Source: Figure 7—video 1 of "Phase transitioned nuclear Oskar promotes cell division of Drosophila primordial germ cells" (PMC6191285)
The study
The authors examine the germ granules, membraneless protein-RNA bodies organised by Oskar, in the cytoplasm and nuclei of early primordial germ cells (PGCs). They used CRISPR to delete a predicted nuclear localization sequence (NLS) from the endogenous oskar gene and ask what nuclear granules do.

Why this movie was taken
It is the control of a pair; this living embryo comes from a heterozygous Oskar∆NLS/+ mother, the other movie from a mutant mother. Red is His2Av:mRFP, a histone marking chromatin; green is Vasa:GFP, marking germ plasm. Single panel showing the posterior end of the embryo, at the right. Light-sheet microscopy, imaged in 3D every 2 min, starting before PGC buds formed and followed until nuclear cycle 14. The printed clock runs from 0 to 120 min; whether its zero matches the paper's time 0 (first PGC bud) is not stated. No scale bar.

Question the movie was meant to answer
How do the nuclei associated with Vasa:GFP behave over time in a control embryo, and do they divide, when, and how much in step with one another?

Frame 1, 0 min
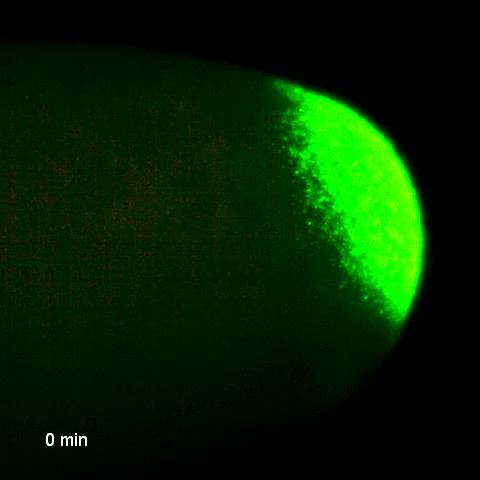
The early Drosophila embryo is a syncytium: its nuclei divide rapidly and nearly synchronously in one shared cytoplasm, driven by maternal stores. In the ovary, Oskar gathers Vasa, other proteins and RNAs such as nanos into germ granules anchored at the posterior cortex. From other work, a few nuclei reach this pole around cycles 8–9, and their centrosomes draw granules in along microtubules. The cortex then bulges into buds that pinch off as primordial germ cells, which leave the somatic division rhythm, divide only a few more times and become quiescent. Granules also form inside PGC nuclei. Deleting Oskar's NLS tests what those do, and this heterozygous-mother control should show the normal pattern of PGC division.

At this moment the germ plasm is in place but has not yet been taken up by nuclei. Vasa fills a cap under a smooth posterior surface with no buds. The cap looks continuous, but its signal is at the top of the display range, so separate granules could be hidden there; at its thinner anterior edge Vasa is resolved as puncta, as expected for a particulate material held at the cortex. His2Av shows no distinct nuclei at the surface, so they are probably still deep in the yolky interior, where light-sheet detection is poor. The embryo is therefore probably in a pre-bud cleavage cycle.

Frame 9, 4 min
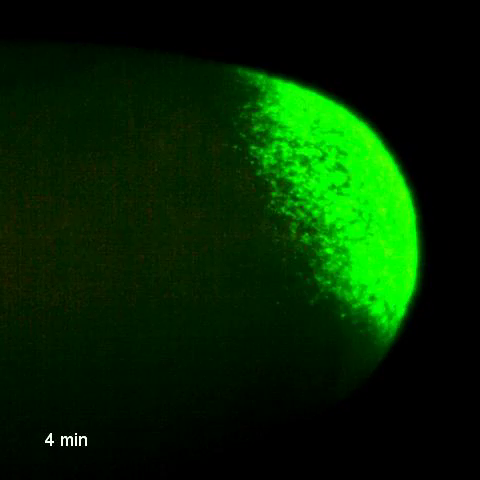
The germ plasm is being stretched along the cortex, from the pole toward the middle of the embryo. The Vasa cap's anterior margin has advanced on both flanks while the posterior tip has barely moved, so drift of the whole embryo is a poor explanation. The front half of the cap has also opened into a mesh of granule clusters separated by small gaps, mostly after 2 min. Existing germ plasm spread over a larger area would look like this, and new Vasa is not needed to explain it.

In other work on cleavage-stage embryos, cell-cycle oscillations drive pulses of cortical actomyosin contraction that pull surface material toward mid-embryo; such a pulse is probably acting here. Granules starting to come loose from the cortex could add to the break-up. The gaps are irregular rather than round, His2Av still shows no distinct nuclei, and the surface remains smooth, so nothing yet indicates that nuclei have arrived or begun budding.

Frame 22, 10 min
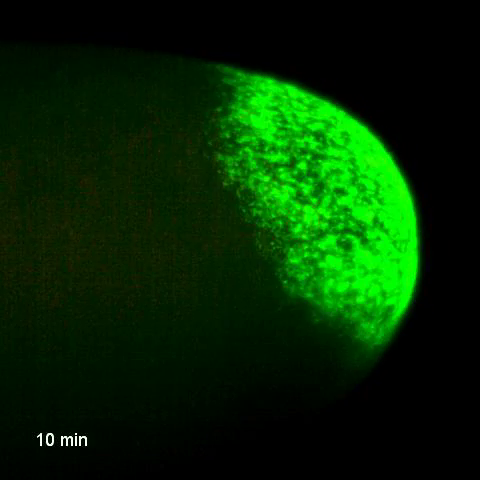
The germ plasm is stretched again after a pause, which supports pulsed cortical pulling over steady spreading. The first stretch slows between 4 and 6 min and stops between 6 and 8 min, while the Vasa mesh loosens slightly; between 8 and 10 min the cap's anterior margin again moves clearly toward mid-embryo on both flanks, with the posterior tip still nearly fixed. The new pull starts at least 8 min after the first one began, compatible with the short cleavage cycles known from other work, though two steps cannot establish a rhythm.

The break-up now reaches most of the cap: the formerly continuous-looking Vasa sheet nearer the pole divides into coarse patches, some drawn into streaks along the embryo's long axis. Stretching a fixed amount of germ plasm would thin and split it this way. Granules may also be detaching from the cortex, which in other work accompanies the arrival of nuclei and their centrosomes. His2Av still resolves no nuclei at the pole and no buds have formed, so arrival remains unconfirmed.

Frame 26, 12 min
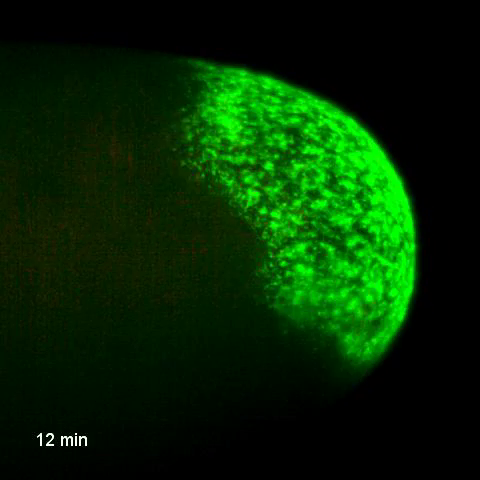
The germ plasm continues to be pulled toward mid-embryo, so the stretch that began after 8 min is one sustained phase of at least 4 min rather than a single 2-min jerk. The Vasa margin advances on both flanks, and a dense patch near the leading edge appears to travel forward with it, which suggests that cortex and attached granules move together. The pole tip shifts only slightly.

The near-continuous Vasa layer at the pole now breaks into separate clumps and dims as the cap enlarges, as expected if a limited stock of granules is spread over more surface. Granules are probably also coming off the cortex and clustering; in other work, arriving centrosomes trigger this release, and motors then carry granules along astral microtubules. Stretching alone could still produce the clumps, however: they are not arranged around visible nuclei, His2Av resolves none at the pole, and no buds have formed.

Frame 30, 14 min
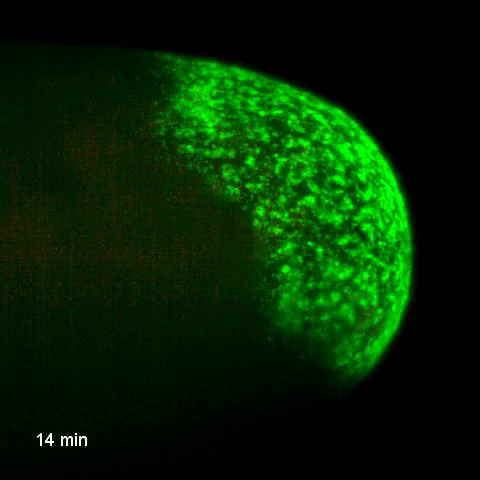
The germ plasm is still being stretched, so this pulling phase has now lasted at least 6 min, but it has become lopsided. On one flank the Vasa margin and the dense patch behind it travel together toward mid-embryo, while the middle of the margin and the opposite flank shift much less. A short Vasa streak near the pole hardly moves, so the material is extending rather than the whole embryo sliding. Actomyosin tension is probably stronger on one side, although a slight roll of the embryo could exaggerate the difference.

The Vasa layer also separates further into discrete clumps with wider gaps, and dims near the pole, consistent with spreading. Some clumps are now curved, like short arcs, which stretching alone explains less well; granules are probably detaching and gathering locally, perhaps along microtubules. The arcs do not enclose any resolved His2Av nuclei, and the surface remains smooth, so nuclear arrival and budding are still not shown.

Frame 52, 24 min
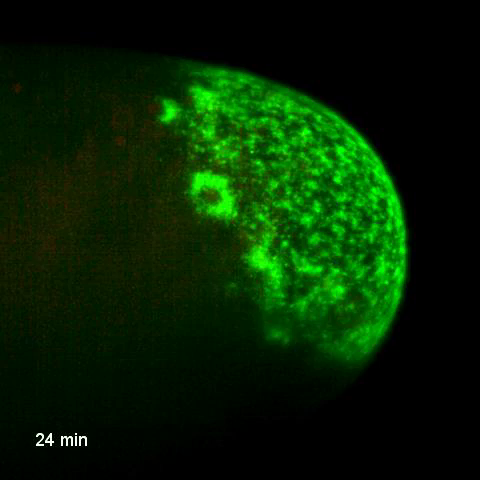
The first nuclei have now reached the germ plasm and are gathering it around themselves. A compact Vasa cluster forms at the cap's anterior margin at 22 min, and by 24 min it has opened into a thick ring around a Vasa-poor centre with weak His2Av signal, almost certainly a nucleus. A separate cluster sits just ahead of the margin on one flank and an elongated one farther along it, probably beside nuclei too faint to resolve. Faint His2Av spots also appear anterior to the cap, so nuclei are surfacing more widely.

Such rapid, local concentration fits active capture, which in other work depends on centrosomes and dynein moving granules along astral microtubules. The rest of the cap remains a dim mesh with no rings, so the curved clumps at 14 min were probably not early capture.

The lopsided stretch had ended by 16 min: the flank pulled farthest partly recoiled toward the pole while the middle of the margin crept forward, and the margin then held nearly still until 22 min. No buds or divisions are visible yet.

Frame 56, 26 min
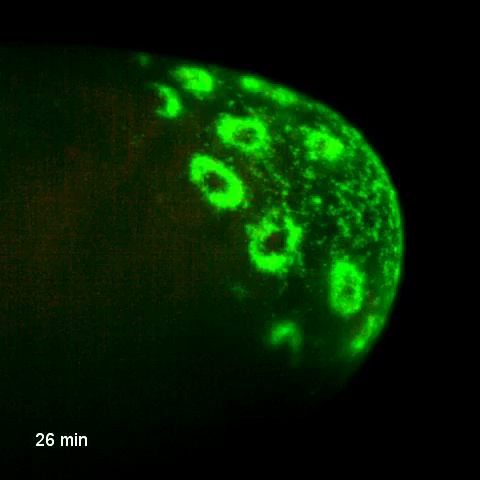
Nuclei have now captured germ plasm across most of the cap, within a single 2-min interval. At least five Vasa rings surround Vasa-poor centres, some with faint His2Av signal, and crescents and compact clusters on the flanks probably mark further nuclei seen partly or edge-on. The mesh between the rings has emptied as they brightened, so existing granules are being moved rather than new Vasa made.

Near-simultaneous capture suggests that these nuclei surfaced together and share a cell-cycle state. The extreme pole keeps its mesh, so capture is running from the cap's anterior margin toward the tip, probably because nuclei reach the tip last. Fine rows of puncta between rings could be granules travelling along astral microtubules.

The first ring has lengthened and is thickest toward its two ends, as expected if granules gather at two separated centrosomes, perhaps ahead of mitosis. Chromatin is too faint to show division, and the surface has not clearly budded.

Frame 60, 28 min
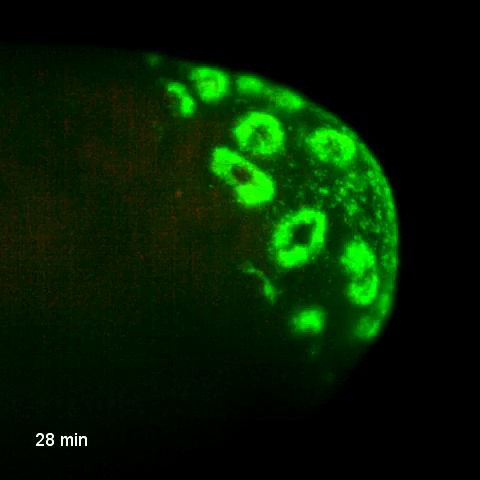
Nuclei have nearly finished gathering the germ plasm within reach, and some are probably entering mitosis. Vasa collars are denser and smoother-edged, while the mesh between them has largely cleared; only scattered puncta and a thin layer remain near the tip, which supports continued inward transport of existing granules. The first-captured nucleus now carries two unequal Vasa lobes flanking a small core with faint His2Av signal, and a ring near the pole has become a two-lobed body. Granules massed at opposite spindle poles would look like this, but two overlapping nuclei could explain the latter, and separated chromosomes are not resolved.

The nuclei also shift together toward the pole, with the flank clusters, while the tip retreats slightly, so this is not whole-embryo sliding. Cortical tension is probably relaxing after another contraction; in other work such contractions fade as Cdk1 rises toward mitosis. A thin Vasa strand near the anterior margin may mark a nucleus capturing little germ plasm. Distinct buds are still absent.

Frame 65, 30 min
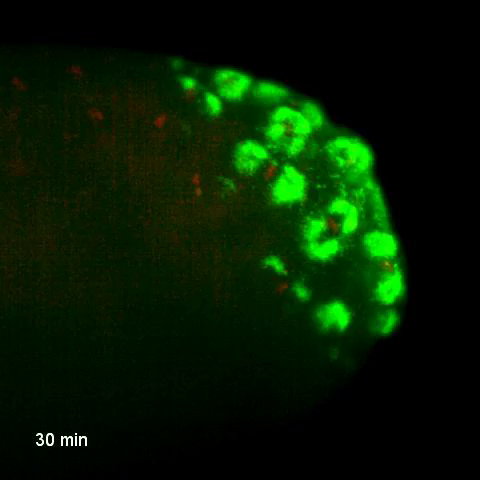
The pole nuclei are now in mitosis, and their germ plasm has been divided between the spindle poles before the chromosomes visibly separate. His2Av has sharpened into small, compact spots, as expected for condensed chromosomes. Several spots lie between paired Vasa masses: the first-captured nucleus's two lobes have separated, the large ring has opened into facing crescents, and the thin anterior strand has become two small clusters. The two-lobed body near the tip has one chromatin spot in its gap, favouring a single spindle over overlapping nuclei. Granules probably stay attached to centrosomal microtubules, giving each daughter a share. Most chromatin is still one mass, so this is probably around metaphase.

Compact chromatin also appears in nuclei anterior to the germ plasm, so pole and somatic nuclei still share a cycle, roughly in step at 2-min resolution.

The surface is now scalloped, bulging over a Vasa-surrounded nucleus on one flank: probably the first pole buds. Nuclei continue moving poleward, consistent with cortical relaxation.

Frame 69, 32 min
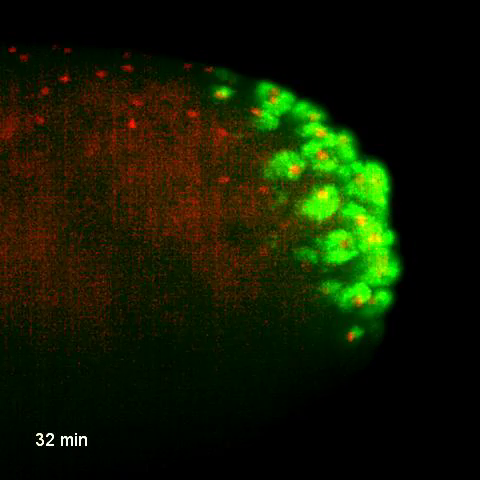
The pole nuclei have now separated their chromosomes, and each daughter set has gone to its own share of germ plasm. The clearest case is the first-captured nucleus: its single chromatin spot between two Vasa lobes has become two spots, each on the facing side of one lobe, as expected in late anaphase or telophase. The pair of small clusters on one flank has likewise resolved into two, each with its own chromatin, and most Vasa bodies now carry a compact spot. This supports granules staying at the spindle poles through division.

Separation is nearly synchronous within one 2-min interval. Compact somatic chromatin suggests a similar phase, but the higher His2Av count there is partly improved detection, since background rose too.

The Vasa bodies have also moved poleward and crowded together, while the tip barely shifted, so cortical recoil probably continues. Several rounded bulges now scallop the surface, strengthening the case for budding, though pinching off is not shown.

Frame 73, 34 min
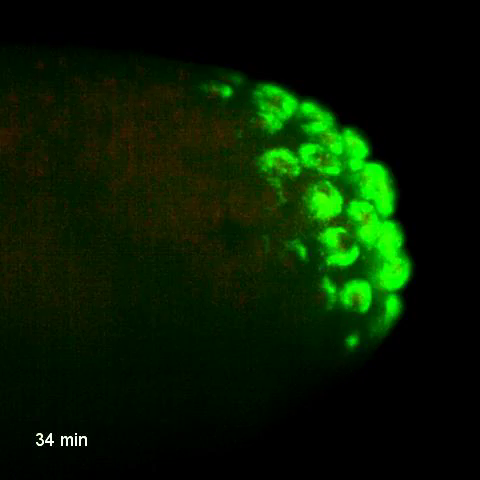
The pole nuclei have left mitosis and are re-forming as interphase nuclei, each taking its inherited germ plasm with it. The compact His2Av spots give way to broader, fainter, Vasa-poor areas, as expected when chromatin decondenses and the nucleus swells; a lower His2Av background exaggerates the fading. Somatic spots vanish in the same interval, so the two populations still appear roughly in step.

The Vasa masses, which lay to one side of the chromatin, now wrap around it as horseshoes and incomplete rings. One large mass has opened a small nuclear hollow on the side where its chromatin spot lay. In other syncytial embryos, centrosomes separate around the nucleus at about this stage, and granules are probably carried with them.

The pole surface now pushes outward into distinct rounded bulges with clefts between them, while the anterior Vasa bodies do not follow uniformly. This is local budding rather than whole-embryo sliding, though cell separation remains unproven.

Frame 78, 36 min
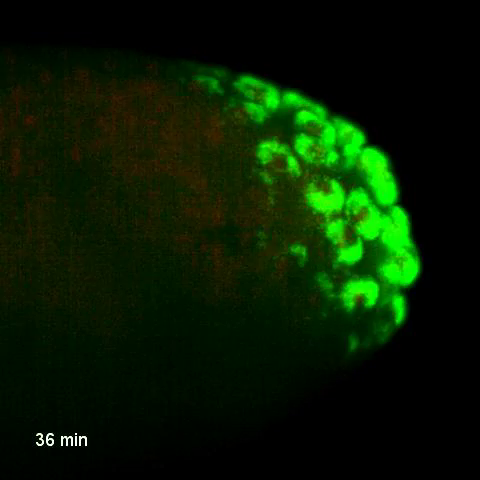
The pole nuclei are now in interphase, and growing nuclei push their germ plasm aside while keeping it close. The Vasa-poor hollow in the large mass has widened into a notch with diffuse, weak His2Av signal. The neighbouring Vasa body nearer the tip has parted around a broader nuclear area, and others form open horseshoes. Granules therefore stay on part of the nuclear periphery, probably held near the separating centrosomes, rather than spreading evenly around it. No compact chromatin pairs appear, so the next division has not begun.

The cortex is also moving again. Buds on one flank shift toward mid-embryo and flatten, while the tip pushes slightly outward and the deeper Vasa bodies move less. A new interphase contraction of cortical actomyosin could do this, reversing the mitotic recoil, though buds near the tip drift toward the same flank, so a slight roll may contribute. Clefts persist between the tip buds, but the flattening elsewhere shows that the budded outline is still easily reshaped; pinching off remains unproven.

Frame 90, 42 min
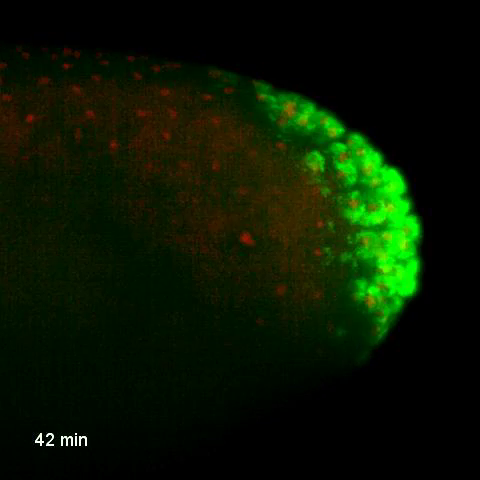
The pole nuclei have gone through a second division with their germ plasm, about 10 min after the first, in line with early syncytial cycle lengths known from other work. Hollow-looking interphase nuclei persist through 38 min. At 40 min, His2Av is condensed into short bars between paired Vasa masses, as expected at metaphase, with one bar perhaps already splitting. By 42 min, the Vasa bodies are smaller and more numerous, many with a compact chromatin spot, indicating that daughters have separated and again shared the granules.

Somatic nuclei condense at 40 min and also become smaller and more numerous by 42 min, so the pole nuclei still keep their rhythm at this resolution.

The Vasa cap also recoils and crowds toward the pole between 40 and 42 min, while the tip barely moves. This repeats the previous mitosis and supports interphase contraction followed by mitotic relaxation. In other work buds pinch off around such a division, but crowding hides whether they have here.

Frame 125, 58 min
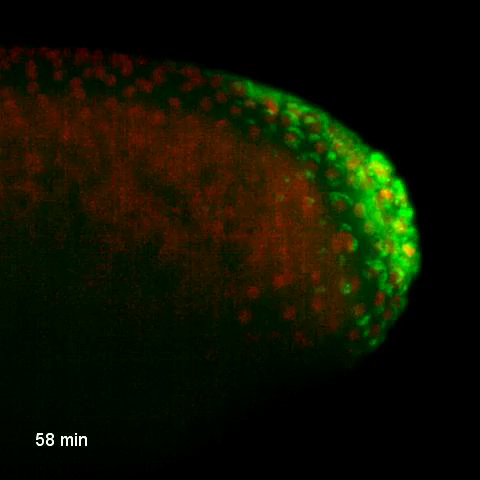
The soma completes a third division about 12 min after the second, and the outermost Vasa-rich nuclei now appear to fall out of step with it. Everything is in interphase from 44 to 48 min, with Vasa horseshoes around faint nuclei. Somatic chromatin starts to condense at 50 min. By 52 min it is compact in the soma and in many nuclei carrying less Vasa or lying deeper, and by 54 min nuclei are smaller and more numerous. The nuclei of the outermost Vasa-rich cells, however, are still round and diffuse at 52 min. At 58 min somatic nuclei are broad and diffuse again, while several of these outer cells hold compact chromatin about twice as bright as the soma's, so they are probably in a mitosis the soma has already finished. In other work, new PGCs withdraw from the cell cycle while somatic nuclei keep dividing in synchrony (PMC9812407). Overlap with deeper nuclei could add brightness, and single cells cannot be followed through the division.

The germ plasm is also being sorted. Nuclei on the flank carry only small Vasa crescents beneath a smooth surface, whereas Vasa-rich nuclei form a raised, bumpy cluster at the pole. The cluster probably contains the true PGCs, and the flank nuclei probably stayed in the syncytium with leftover granules. Membranes are unlabelled, so closure is inferred.

The cap stretched in interphase, recoiled by 54 min, and is stretching again, so the contraction cycle repeats.

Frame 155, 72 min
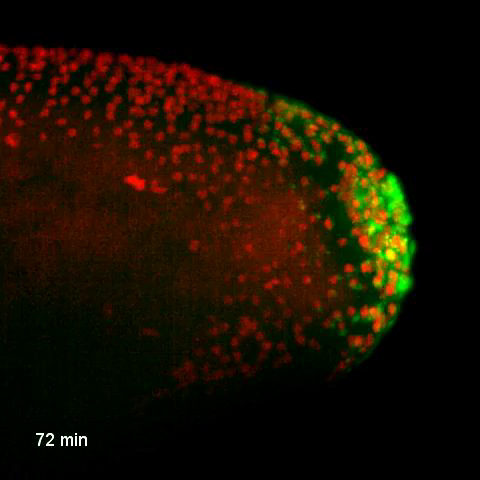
The somatic nuclei complete a fourth division, and the outermost PGCs do not join it. While somatic nuclei stay broad and diffuse from 58 to about 64 min, outer Vasa-rich cells hold compact chromatin, at 60 min more than twice as bright as the soma's; one such spot at 60 min gives way to two at 62 min, as expected if that PGC divided alone, although neighbouring cells could overlap. The bright cells differ from one interval to the next, which suggests that PGCs now divide one by one.

At 66 min somatic chromatin begins to condense a short way ahead of the germ plasm, before nuclei beside it and before those farther toward mid-embryo. Condensed bars are widespread by 68 min, and daughters make the nuclei clearly more numerous at 70–72 min. In other work such mitotic waves start at the embryo's poles (PMC3616919). At 68–70 min the outermost PGC nuclei stay broad and dim beside this condensed soma. Many bright nuclei deeper in the cluster are probably somatic, so PGC divisions cannot be counted. Successive somatic divisions about 10, 12 and 16–18 min apart match the known lengthening of cycles 11–13, so the soma is probably entering cycle 14.

Vasa on the flank nuclei has faded relative to the cluster, sharpening the germline boundary, probably as leftover granules disperse or degrade.

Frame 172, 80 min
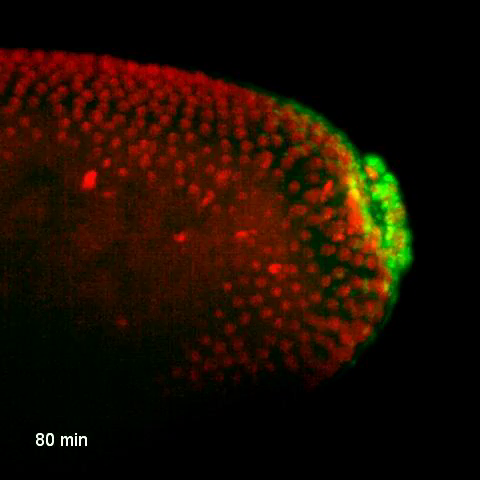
The soma has entered a long interphase, almost certainly cycle 14, and the PGCs now stand apart as a cap outside it. The compact post-mitotic somatic nuclei swell by 74 min, then settle into a more regular array with no new condensation wave. In other work, this pause accompanies zygotic genome activation and cellularization.

Between 74 and 76 min, a continuous layer of somatic nuclei becomes distinct beneath the Vasa-rich cells, and a gap opens between them along one edge. Cortical recoil and expansion of the somatic layer probably contribute, but the cluster also shifts toward one flank, so a slight roll may help expose the boundary. The PGCs are very probably closed cells by now.

At 74 min two compact chromatin spots lie close together on the outer rim of the cluster, where Vasa is rich, while somatic nuclei are already swelling; by 76 min they are gone. This could be one late PGC division, out of step with the soma, though a single time point cannot prove it. Otherwise PGC nuclei mostly carry weak, diffuse His2Av. With the somatic layer now separated, the outermost cells can be recognised as PGCs, which strengthens the case that the compact spots on the rim at 58–62 min were PGC chromatin; bright nuclei deeper in the cluster remain ambiguous.

Irregular bright chromatin bodies away from the orderly layer could be yolk nuclei or defective nuclei dropping inward.

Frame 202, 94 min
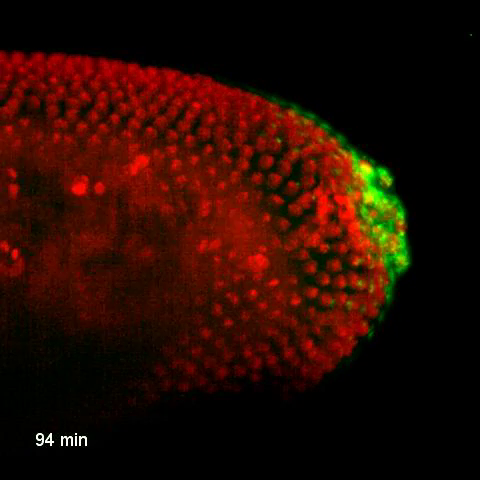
The soma remains in its long interphase while the PGCs settle against it, without a clear division in either population. Somatic nuclei stay single, round and regularly spaced for these 14 min and look somewhat larger and brighter, as expected for nuclei growing in cycle 14, although rising His2Av background contributes. Cellularization is probably under way, but membranes are unlabelled.

The gap between PGCs and soma closes by about 84–86 min, and the cluster then becomes flatter. Closer contact could do this, but the underlying nuclear layer also changes from a thin edge to a broad, irregular patch, so a slight roll is equally plausible.

By 94 min, Vasa outlines several PGC nuclei with distinct His2Av signal but no separating chromosome pairs, which fits mitotic quiescence.

Small Vasa puncta become clearer among nearby somatic nuclei from about 86 min. Some leftover granules therefore probably persist outside the PGCs, so the fading at 72 min was not complete clearance. Bright chromatin clusters in the interior are probably yolk nuclei.

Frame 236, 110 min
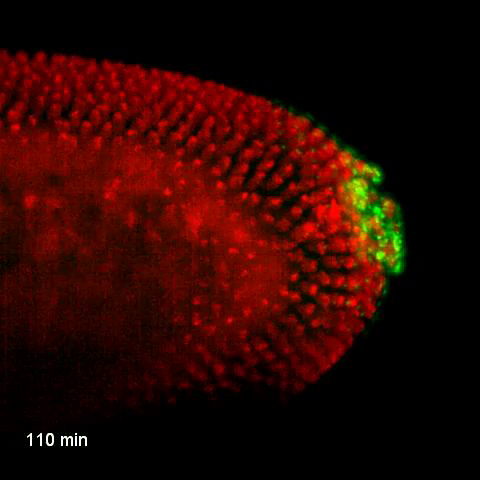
The somatic nuclei are elongating in cycle 14 without dividing. Round at 94 min, they become oval and then form radial columns by 102–110 min, with their long axes across the surface layer; the dark spaces between them narrow into matching lines. From other work, microtubule baskets from apical centrosomes and the lamina protein Kugelkern drive this lengthening as cellularization furrows grow inward. Furrows are unlabelled here, but nuclear elongation makes cellularization much more likely.

The PGCs remain outside this layer as a bumpy, Vasa-rich cluster, with no compact chromatin pairs or clear new daughters, which continues to support quiescence. Vasa looks more clumped within individual cells by 110 min, perhaps as granules consolidate, although cell overlap also changes.

Vasa puncta among somatic nuclei persist to about 106 min and are sparser by 110 min, compatible with clearance or with a shift in view. The probable yolk nuclei gradually dim or disappear from view, likely moving deeper, since they show no orderly division.

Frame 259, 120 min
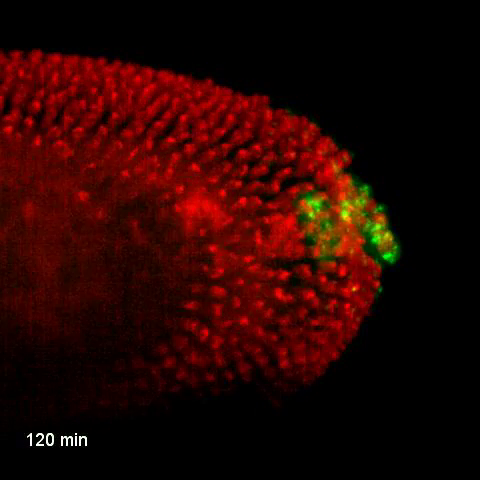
The PGC cluster is being carried away from the pole, probably by the soma beneath it, as cycle 14 nears gastrulation. The move starts slowly by about 112 min and then speeds up: one part of the Vasa-rich cluster advances toward mid-embryo as a coherent patch, while a thinner row stays on the outer rim. By 118–120 min, a Vasa-poor, His2Av-rich strip partly separates them.

In other work, the posterior midgut primordium constricts apically and moves dorsally, taking attached PGCs along; its start could look like this. The leading Vasa edge travels roughly ten times farther than the nuclear columns around the cluster, which barely shift in the same interval. It also travels mainly along the embryo's length, whereas a roll about that axis would carry everything sideways together. Local tissue movement at the pole is therefore more likely than a roll of the whole embryo, although a small tilt could add to the view. No invagination is clear, and PGCs crossing the soma cannot be inferred.

Neither population shows a division. Overall, Vasa-associated nuclei complete two divisions in step with the soma. The outermost PGCs then condense their chromatin out of step from about the third somatic mitosis, before their apparent quiescence; how many of them divide again cannot be counted.

